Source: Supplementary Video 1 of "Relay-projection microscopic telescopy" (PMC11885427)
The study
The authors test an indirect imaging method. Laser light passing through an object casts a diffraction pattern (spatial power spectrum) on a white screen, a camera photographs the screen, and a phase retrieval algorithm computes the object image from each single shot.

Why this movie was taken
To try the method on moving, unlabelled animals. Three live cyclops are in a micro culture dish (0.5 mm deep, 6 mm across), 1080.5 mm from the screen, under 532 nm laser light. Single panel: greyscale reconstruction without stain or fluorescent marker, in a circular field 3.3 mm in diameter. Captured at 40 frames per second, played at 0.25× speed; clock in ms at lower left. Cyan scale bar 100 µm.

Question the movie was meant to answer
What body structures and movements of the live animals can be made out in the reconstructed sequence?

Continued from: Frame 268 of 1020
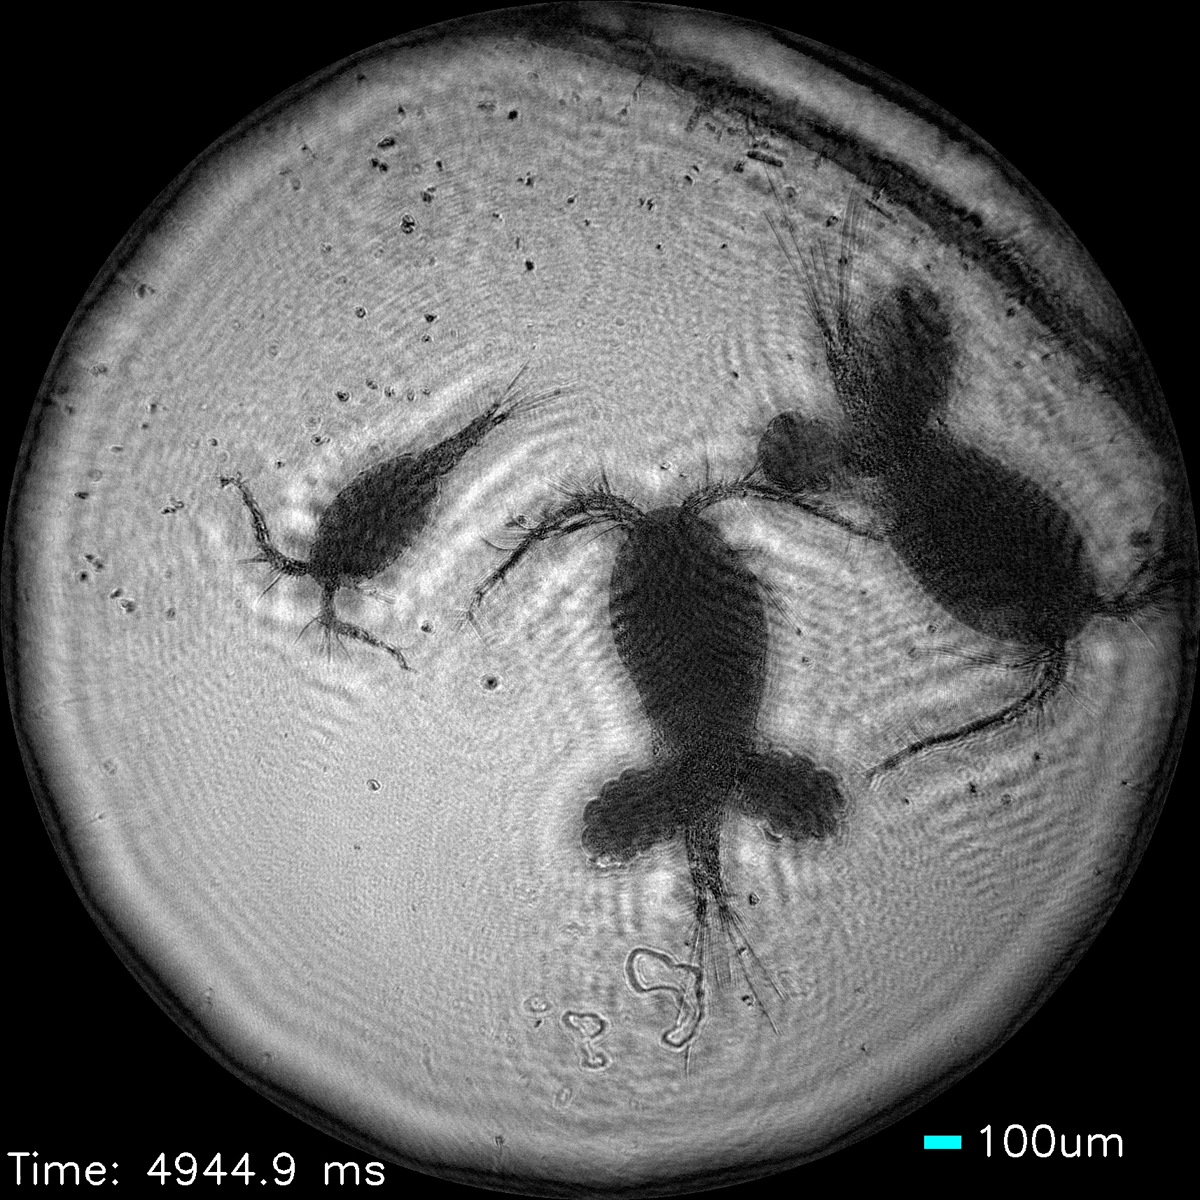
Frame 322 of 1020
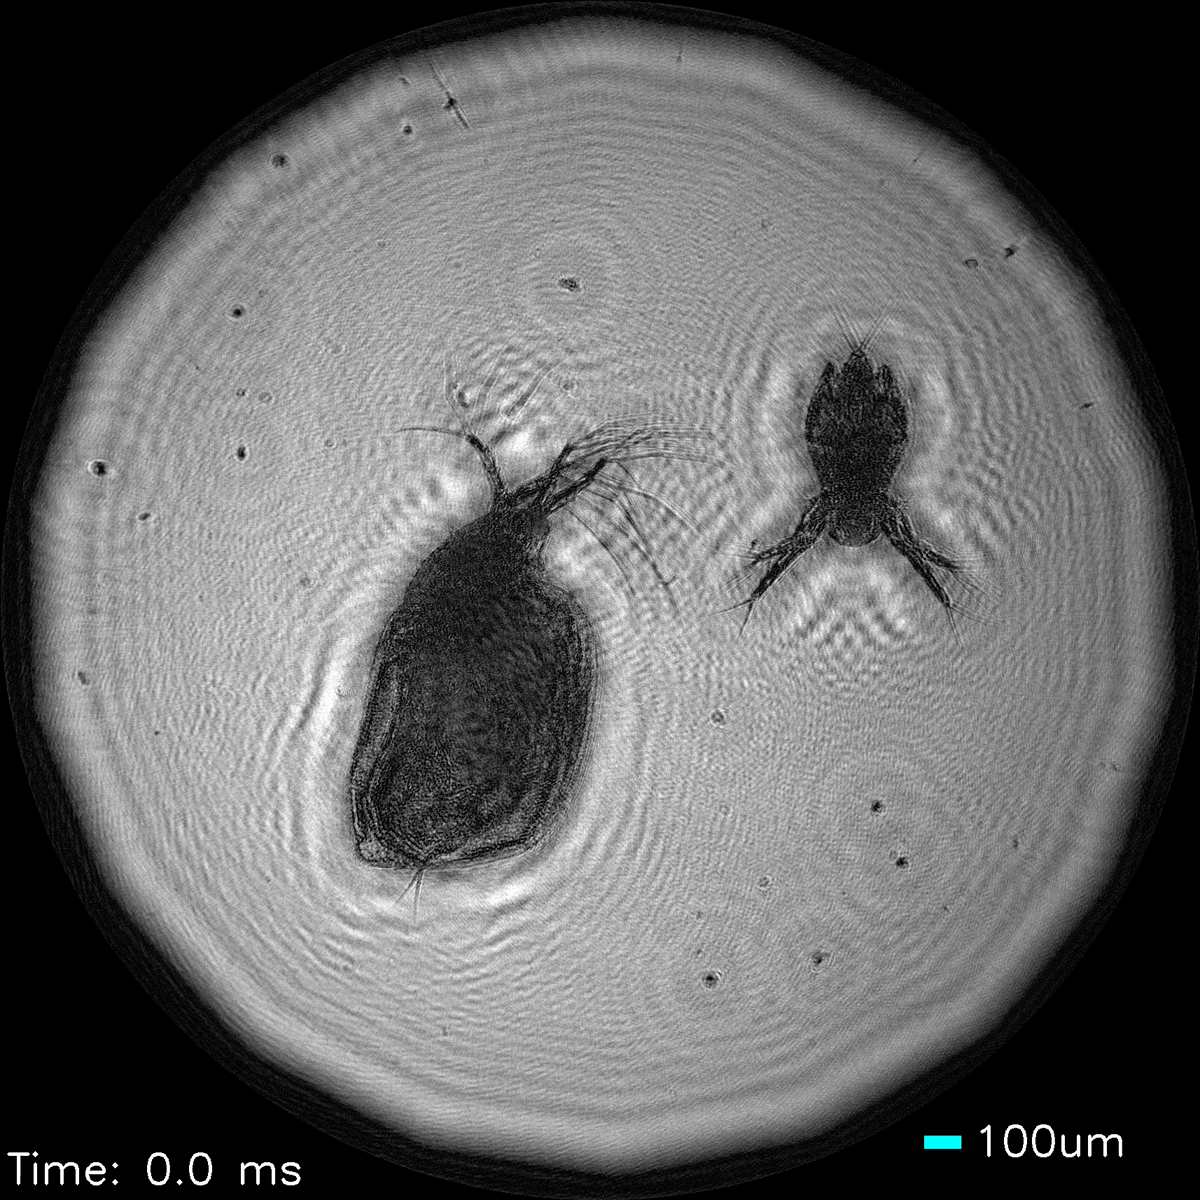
The movie now turns to a different live pair: two water fleas (Cladocera), a larger *Simocephalus vetulus* and a smaller *Moina mongolica*, so the cyclops' behaviour cannot be followed any further. Cladocerans swim by rowing with branched second antennae rather than kicking with paired trunk legs, and both animals hold theirs forward of the head with setae spread, as before a backward power stroke.

*Simocephalus* encloses its trunk in a carapace, whose thin rim transmits more light than the dense body. In cladocerans, this chamber shelters the filter-feeding limbs and, in females, the brood; neither is resolved here. Fine setae project from its rear, probably from the postabdomen.

*Moina*, about 0.5 mm long and headed the opposite way, appears in back or belly view, with its postabdomen and long setae between the carapace valves. Its small size suggests a juvenile, though sex and age remain uncertain. This opening view establishes posture, not movement.

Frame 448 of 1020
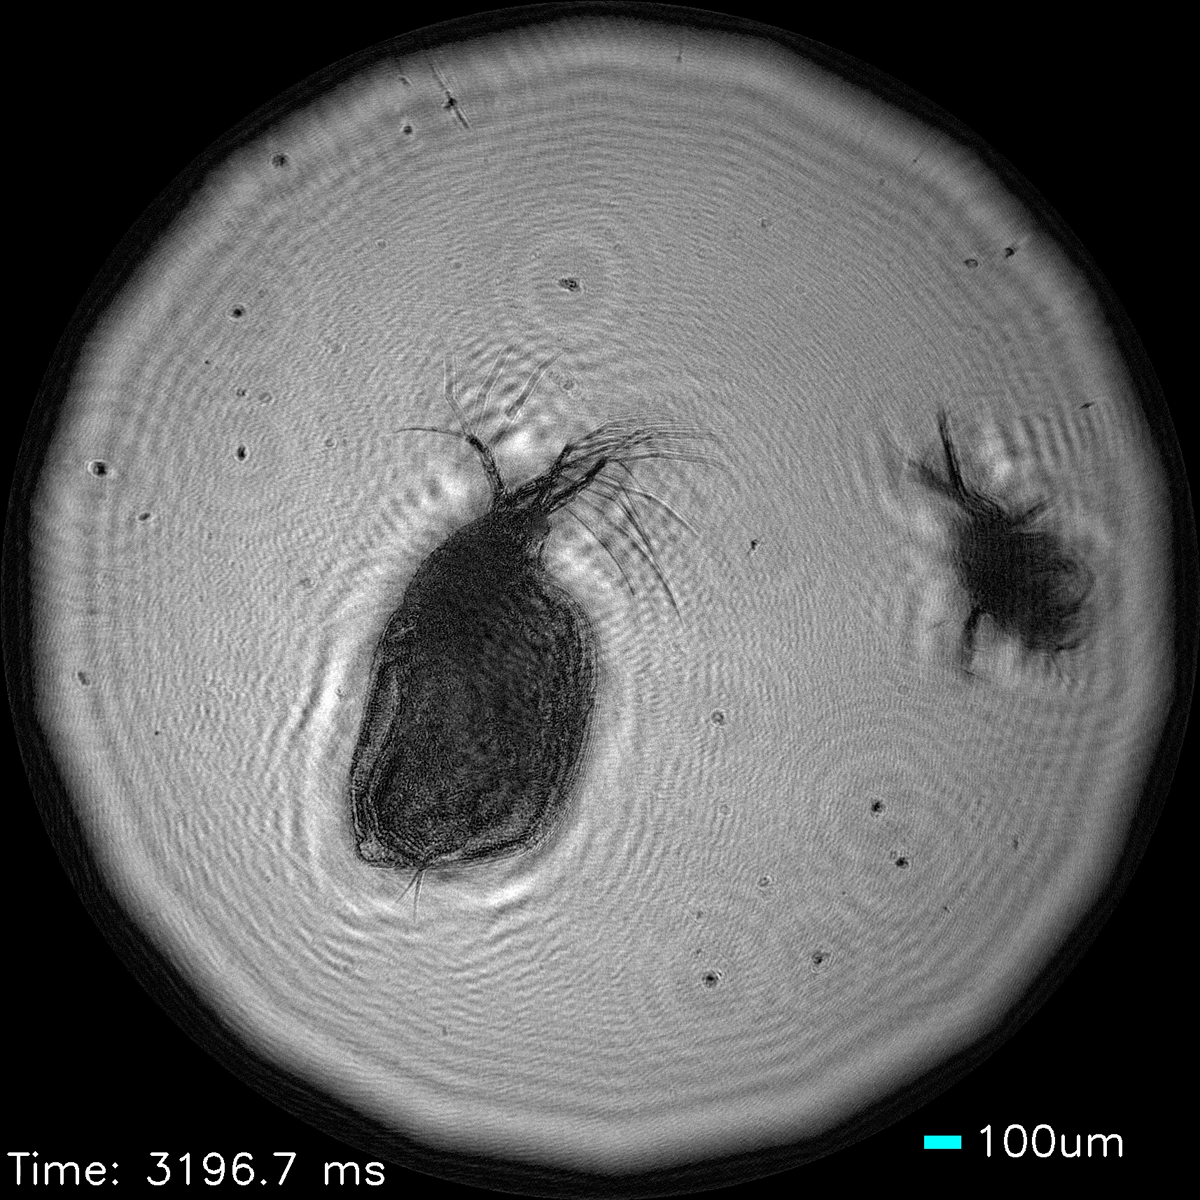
*Moina* alternates rests with quick, turning bursts of headfirst rowing, while *Simocephalus* stays in one place for all 3.2 s. *Moina* holds its pose until about 0.7 s. At 749 ms it is caught in a stroke: both second antennae, pointed forward a moment before, stand out sideways as the blurred body drives ahead. It then tumbles through end-on and side views and by 1049 ms rests beside its neighbour's carapace, antennae a few tenths of a millimetre away. Later bursts, at about 1.2, 2.15 and 3.0 s, each carry it 0.3–0.4 mm within 50–100 ms, with rests of 600–750 ms between them, and turn its heading by tens of degrees. So a burst probably needs only one or a few strokes, and unequal strokes of the left and right antennae probably steer it; the full sequence of each stroke is not resolved.

*Simocephalus* shows no change of posture at the close approach. A small dark fleck or limb tip, however, protrudes at its ventral carapace margin, slides about 0.2 mm rearward between roughly 0.7 and 2.2 s, then is lost. This may be a particle worked along the valve gape by the hidden trunk limbs. *Simocephalus* species often anchor themselves by antennal setae, which could explain the otherwise fixed body; wedging in the shallow dish is also possible. Its dense body hides any heartbeat.

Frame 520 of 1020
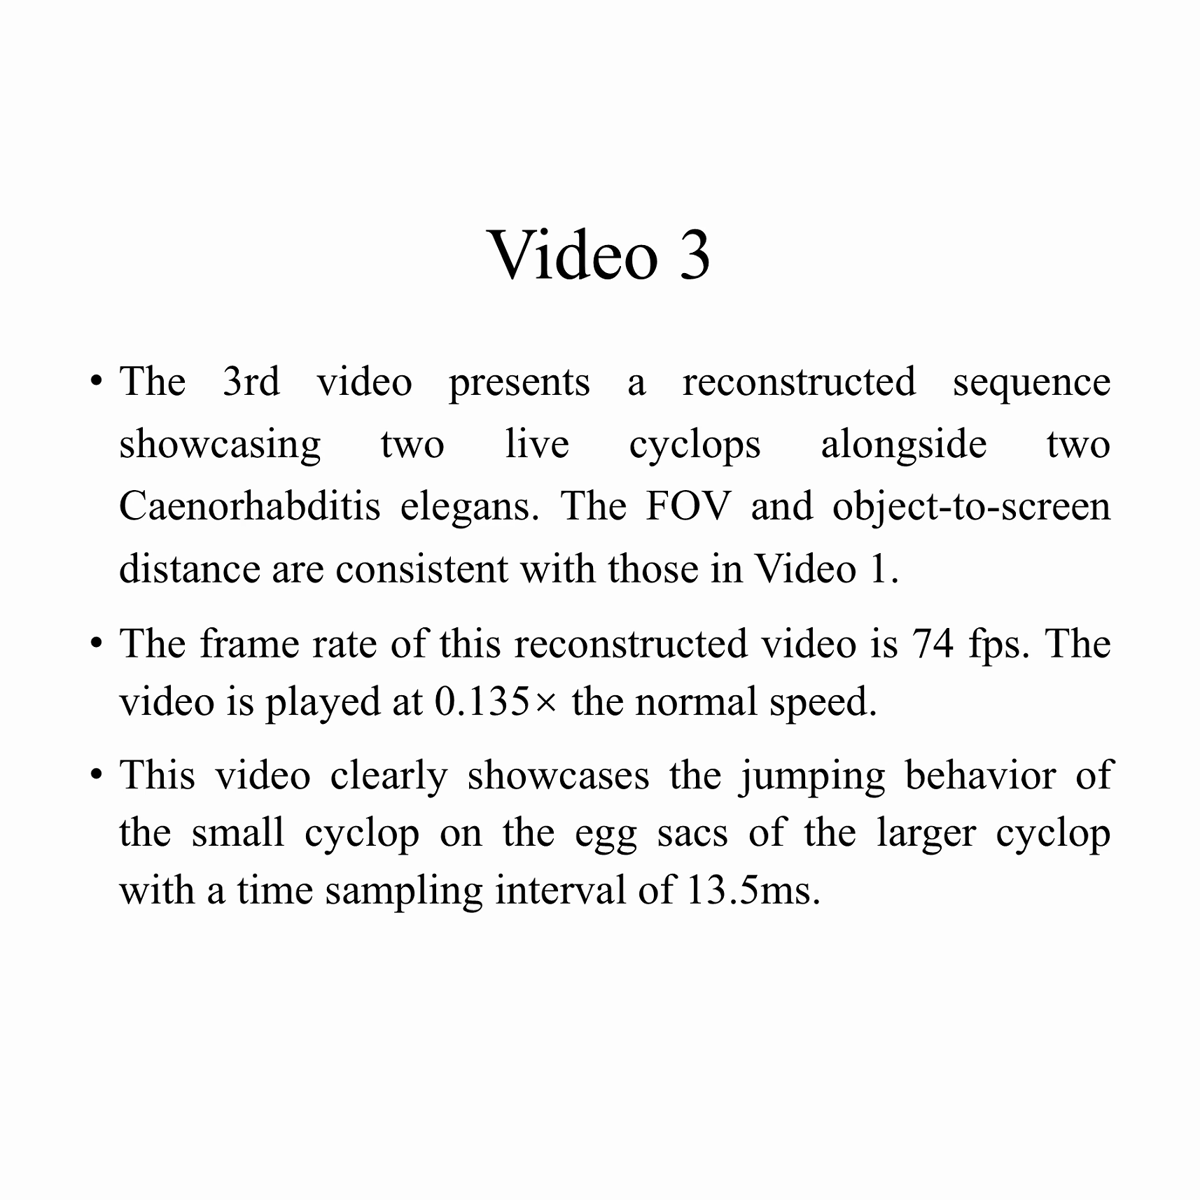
*Moina* swims in bursts separated by motionless rests, while *Simocephalus* holds its pose to the end. By 3397 ms *Moina* has turned and rolled back into symmetrical view, and for about 850 ms it barely drifts, both second antennae held wide. A cladoceran that stops rowing normally sinks, so it is probably resting on a dish surface or sinking along the viewing axis. Then, within 100 ms of 4246 ms, it shoots about 0.5 mm headfirst and turns slightly; midway through, its antennae stand out sideways from a body smeared by motion, as in a power stroke. After another pause of about 150 ms it moves again, rolls onto its side and stops near the field edge, probably because its antennal strokes are uneven.

*Simocephalus* stays put even with no close neighbour, which fits anchoring or confinement. The texture in its trunk flickers about five times a second, but so does the empty water beside it, so that rhythm comes from the recording and cannot be read as limb or heart movement.

The new card, with no animals visible yet, announces two cyclops and two *Caenorhabditis elegans*, so cyclops behaviour can be followed again. The promised jump onto egg sacs may be mate searching or chance; 13.5 ms sampling should show its path, but probably not each leg stroke.

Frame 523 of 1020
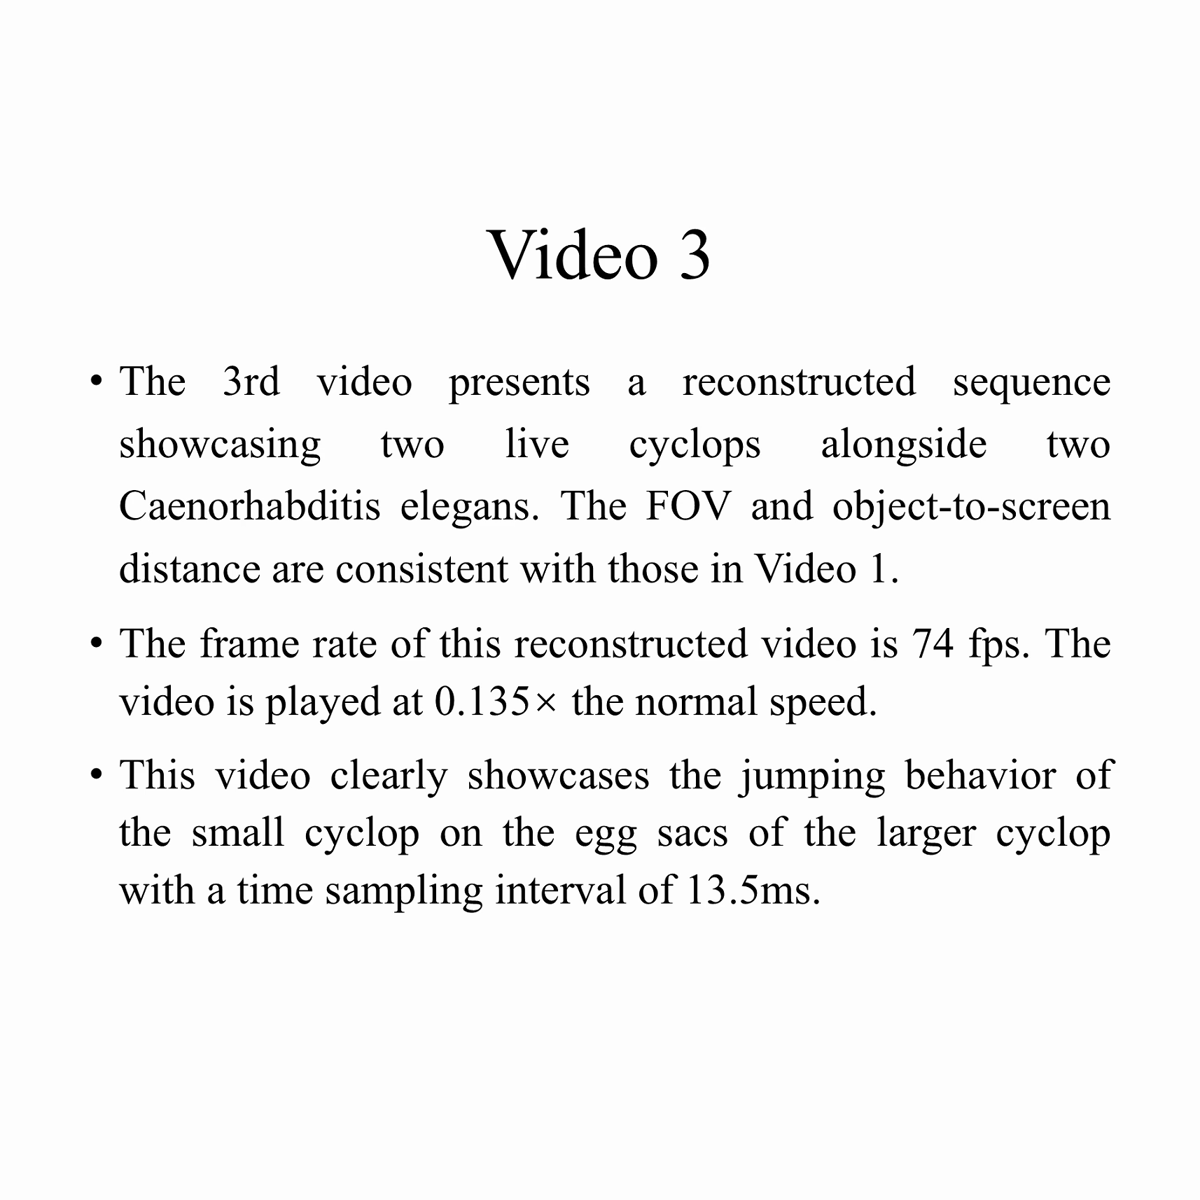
The cyclops and *Caenorhabditis elegans* are not in view yet, because the same card is still showing, so nothing can be said about their posture or activity. If the card is right that the larger cyclops carries egg sacs, it is an adult female. The smaller one's sex and its reason for jumping onto the sacs remain open.

The nematodes should offer a useful contrast in locomotion. In other work, *C. elegans* in water swims by contracting dorsal and ventral body-wall muscles alternately, sending bends along the body about twice a second in healthy adults. Sampling every 13.5 ms would capture each such bend many times over, whereas a copepod's leg strokes last only milliseconds. If the worms are thrashing, their full bending cycle should therefore be readable, while the cyclops' jumps will probably show mainly as displacement and changes in body posture.

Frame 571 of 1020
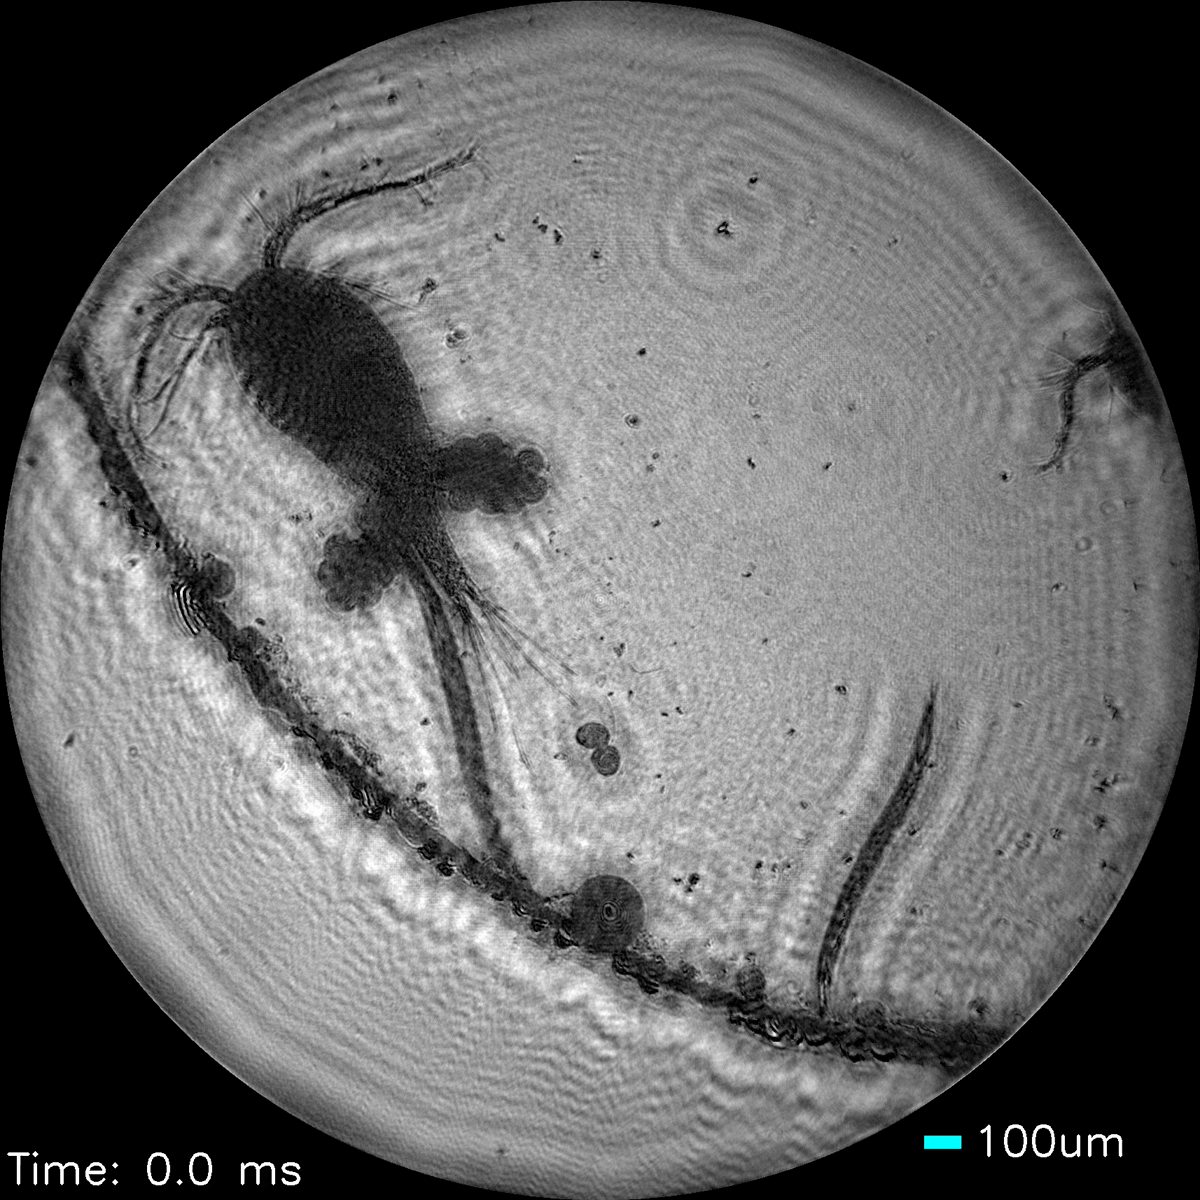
The egg-bearing cyclops, an adult female, starts this sequence with one first antenna extended and the other curving back beside her head, so she is not in a fully folded jump posture. Her paired sacs splay from the urosome and show individual egg outlines. Two loose spheres behind her, each about 90 µm across, are close to those eggs in size and may be shed eggs, but algae or other particles remain possible.

The second cyclops shows only a bristled, bent first antenna at the field edge. The bend could suit a male, but one partial view cannot settle its sex.

Both *C. elegans* expose roughly 0.9 mm of slender body, suggesting adults. One overlaps the female's urosome, without proving contact. Their shallow curves could belong to a swimming bend or to rest. Both reach a debris-lined band, possibly the water's edge, which could restrict their movement. This first view gives posture only.

